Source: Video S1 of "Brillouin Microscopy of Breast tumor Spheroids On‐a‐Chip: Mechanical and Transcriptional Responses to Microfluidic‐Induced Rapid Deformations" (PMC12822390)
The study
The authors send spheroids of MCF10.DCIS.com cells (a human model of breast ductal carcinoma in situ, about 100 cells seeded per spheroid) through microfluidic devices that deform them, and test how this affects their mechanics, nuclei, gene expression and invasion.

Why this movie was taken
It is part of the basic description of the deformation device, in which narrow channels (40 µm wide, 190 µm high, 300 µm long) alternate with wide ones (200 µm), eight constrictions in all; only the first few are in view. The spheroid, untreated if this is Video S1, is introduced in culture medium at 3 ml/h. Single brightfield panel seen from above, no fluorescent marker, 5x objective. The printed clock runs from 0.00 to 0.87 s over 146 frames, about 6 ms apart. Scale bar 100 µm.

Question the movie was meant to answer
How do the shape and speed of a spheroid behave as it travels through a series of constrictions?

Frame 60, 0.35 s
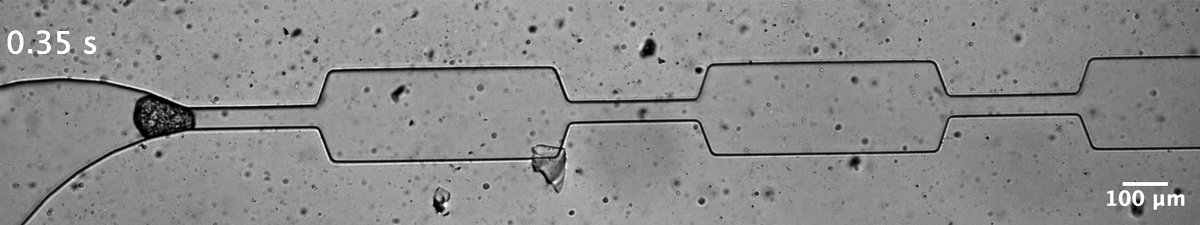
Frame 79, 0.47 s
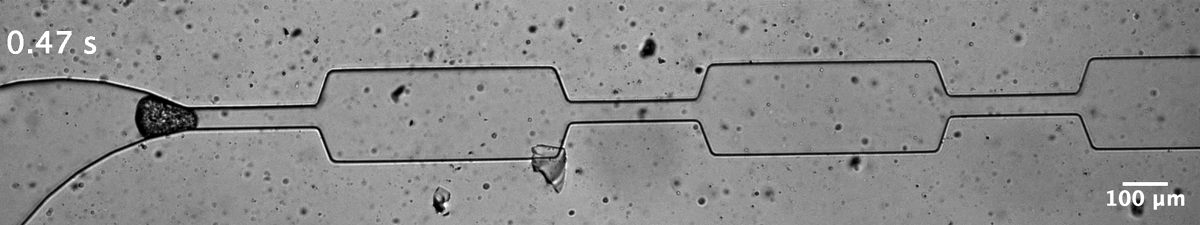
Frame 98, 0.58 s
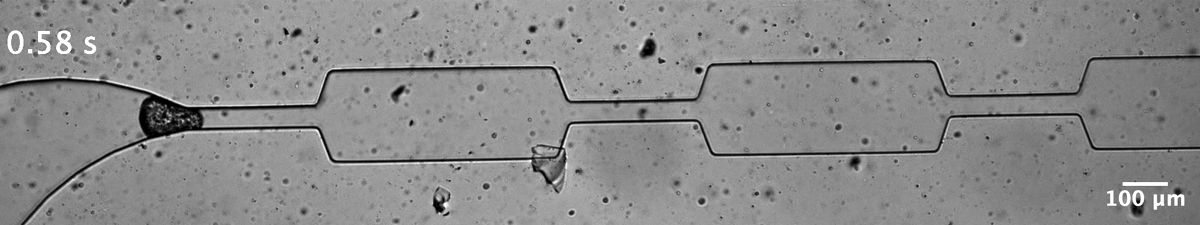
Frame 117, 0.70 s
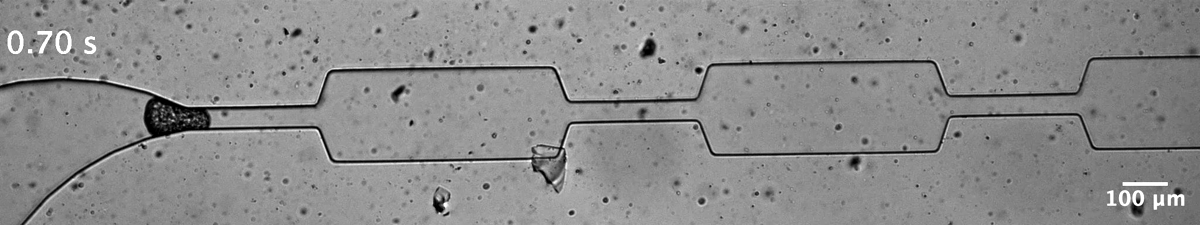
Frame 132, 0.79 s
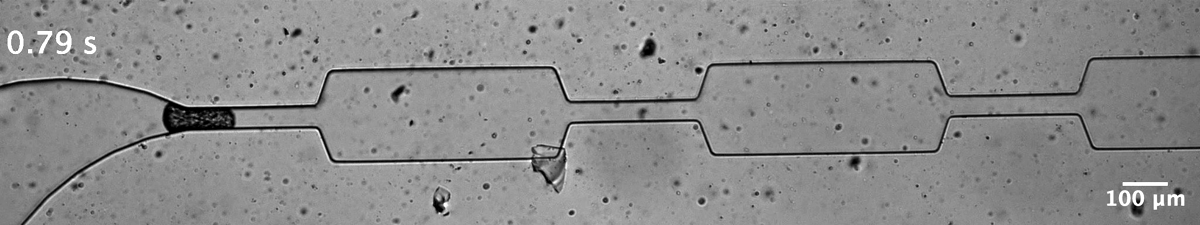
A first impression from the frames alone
Creep slows to a minimum, then reverses into acceleration while most tissue is still outside the throat. Seen: the front slows to about 30 µm/s (0.24-0.41 s), rises to about 0.1 mm/s by 0.47 s, then to 0.3 and above 1 mm/s by 0.79 s. Established: a passive viscoelastic solid under constant load in fixed geometry should only keep slowing. Inference: the turn occurs while the rear bulb has hardly narrowed, so the late geometric explanation (little tissue left to squeeze) fits the breakthrough better than the onset. Using the rough speeds in the notes, front speed multiplied by time remaining to about 0.80 s stays within a factor of two or so (roughly 15-35 µm) over a tenfold speed range. That resembles the inverse time-to-failure form of tertiary creep in yielding materials. Delayed softening, loss of wall grip, rising upstream pressure and geometry could all produce it.

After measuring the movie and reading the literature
Stalled tumour spheroid restarts in a step
In one movie, a tumour-cell ball squeezing into a narrow channel slows almost to a stop and then restarts in a distinct step while its inner texture shifts, rather than in the smooth run-up expected of a material creeping to failure; what causes the step was not tested.

Untested first: pressure was not recorded, the movie has no side view, and the step described below was seen in one entry of the four available. Its cause is open.

The first reader saw a spheroid creep ever more slowly into the first throat, then accelerate while most tissue was outside. Tracking confirms it. The front slows from 64 to 23 µm/s (frames 51-60), with about 13% of the projected area in the throat, then speeds up. A minimum followed by acceleration also occurs in all three entries in the two other movies that show entries, so this part is ordinary.

The acceleration is not one smooth run-up. Speed rises four- to five-fold over frames 68-85 to 123 µm/s, dips to about 95, and climbs steeply only later. During the step front and rear move together with almost no stretch. The step falls between compression keyframes and there is no drift.

This counts against an inverse time-to-failure law across the onset. Speed times remaining time is 11 µm at the minimum, 37 after the step, then about 20, and a fit to frames 91-120 misses the front by 110 µm at frame 132. The late part does fit, here and in two entries of another spheroid, where geometry may explain it equally well.

At the step, interior texture, almost frozen in the stall, changes about ten-fold faster, then settles although the spheroid moves faster. A rear-lower patch shifts first; later most of the interior moves as one. A roll, a height shift or local cell rearrangement would all look like this. Texture change and acceleration coincide, with no lead either way, so a pressure burst acting on both remains possible. Against a necessary link, another spheroid shows a smaller speed bump without texture change; but a degraded copy of the main movie shows that such an event would barely be detectable there.

In a crude elastic model resistance is still rising slightly at the step and falls after about frame 100. So the reader's view that 'little tissue left' suits breakthrough better than onset is supported, within that model; tissue yielding is not shown.

The paper gives transit times and channel means, with wide scatter unrelated to size in controls. Rearrangement of spheroids on entry is known. What is left is its coincidence with a step in one spheroid. Side-view imaging with a pressure trace over many entries would decide.

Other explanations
Upstream pressure rise or pump burst, 0.25: flow is set by a syringe pump at constant rate, and the authors mention bursts on clogging. Throat and wide-channel widths change by at most 0.01 px over frames 61-89, and no other spheroid is in view, but neither measures pressure. A burst could move the tissue and shift its texture at once, as the zero lag allows.

Loss of wall grip, overlapping with the best reading: front and rear advance together (length 63.7 to 64.3 px, frames 57-81).

Tertiary creep with inverse time to failure, 0.15 for onset: speed times (0.79 s - t) is 10.7 µm at the minimum, 36.6 µm after the step, then 19-23 µm. A fit to frames 91-120 misses the front by 22.7 µm at frame 130 and 110 µm at frame 132. For it: frames 81-132 fit well (A=23 µm, rms 0.72 µm), and late parts of s003 C1 and C3 fit with A=17-21 µm. That form means speed grows exponentially with distance, which geometry could also give (inference).

Geometry alone, 0.15 for onset: explains a minimum, but the modelled resistance was still rising when speed had quadrupled. The model is 2-D with linear elasticity; near force balance small errors matter.

Codec artefact: unlikely for the step, given its size and position between keyframes. Ripples in s003 speed are not interpreted.

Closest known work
Nearest: PMC11949850 (opened, passages), ovarian cancer spheroids in a constriction; lumenless ones show asymmetric, poorly correlated cell flows on entry. Same: internal rearrangement on entry. Left as new: its coincidence in time with a step in speed, in one spheroid.
PMC6255798 (opened, passages): HeLa cells are slow in entry and fast in transit (4, 70, 26 mm/s), and aggregates rearrange on entering, at constant flow. Covers slow-then-fast passage; no onset kinetics.
PMC10045894 (opened, passages): spheroid aspiration, elastic jump then steady creep; no acceleration.
PMC10933735 (opened, passages): gels with a shear-rate minimum and (tf-t)^-1 failure, the form the first reader proposed; not passage through a funnel.
PMC10673488 (opened, passages): droplet transit theory without yielding. PMC10366299 (opened, passages): single-cell constriction model.

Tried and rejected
My first draft said texture changed before the outline sped up; the lag test gives a peak at zero lag, so no lead is claimed.

Sensitivity control: the main movie degraded to s003 contrast and noise gives 0.29 (maximum 0.37) at the event against 0.22-0.25 around it, barely detectable; so s003 C1 staying at or below 0.08 is weak evidence of absence. The s003 C3 windows lie by static corners and respond little to motion (0.004 during creep), so not testable. s004 is dark and fast: decorrelation at one-frame lag is 0.62 falling to about 0.13, and the last windows are mixed with wall or background.

Dropped: wall position as a pressure gauge (late 0.05 px change is near codec limits); kymograph streaks as cells travelling about 20 px (tracking allows at most 4.8 px over frames 18-60); rim thickness (too coarse). Block speeds at frames 74-79 have low correlation, 0.65-0.88 in the middle of the body. Zeros in a check underestimate slow motion. s003 C2 tracking failed.

Movie identity is inferred: s002 and s005 are 35-frame files of the same size (s002 shows a trap; s005 was opened, not viewed), and s006 shows traps and the channel exit, so file order does not follow video order. Main as untreated, s004 as ROCK-inhibited and s003 as RhoA-activated are presumptions.

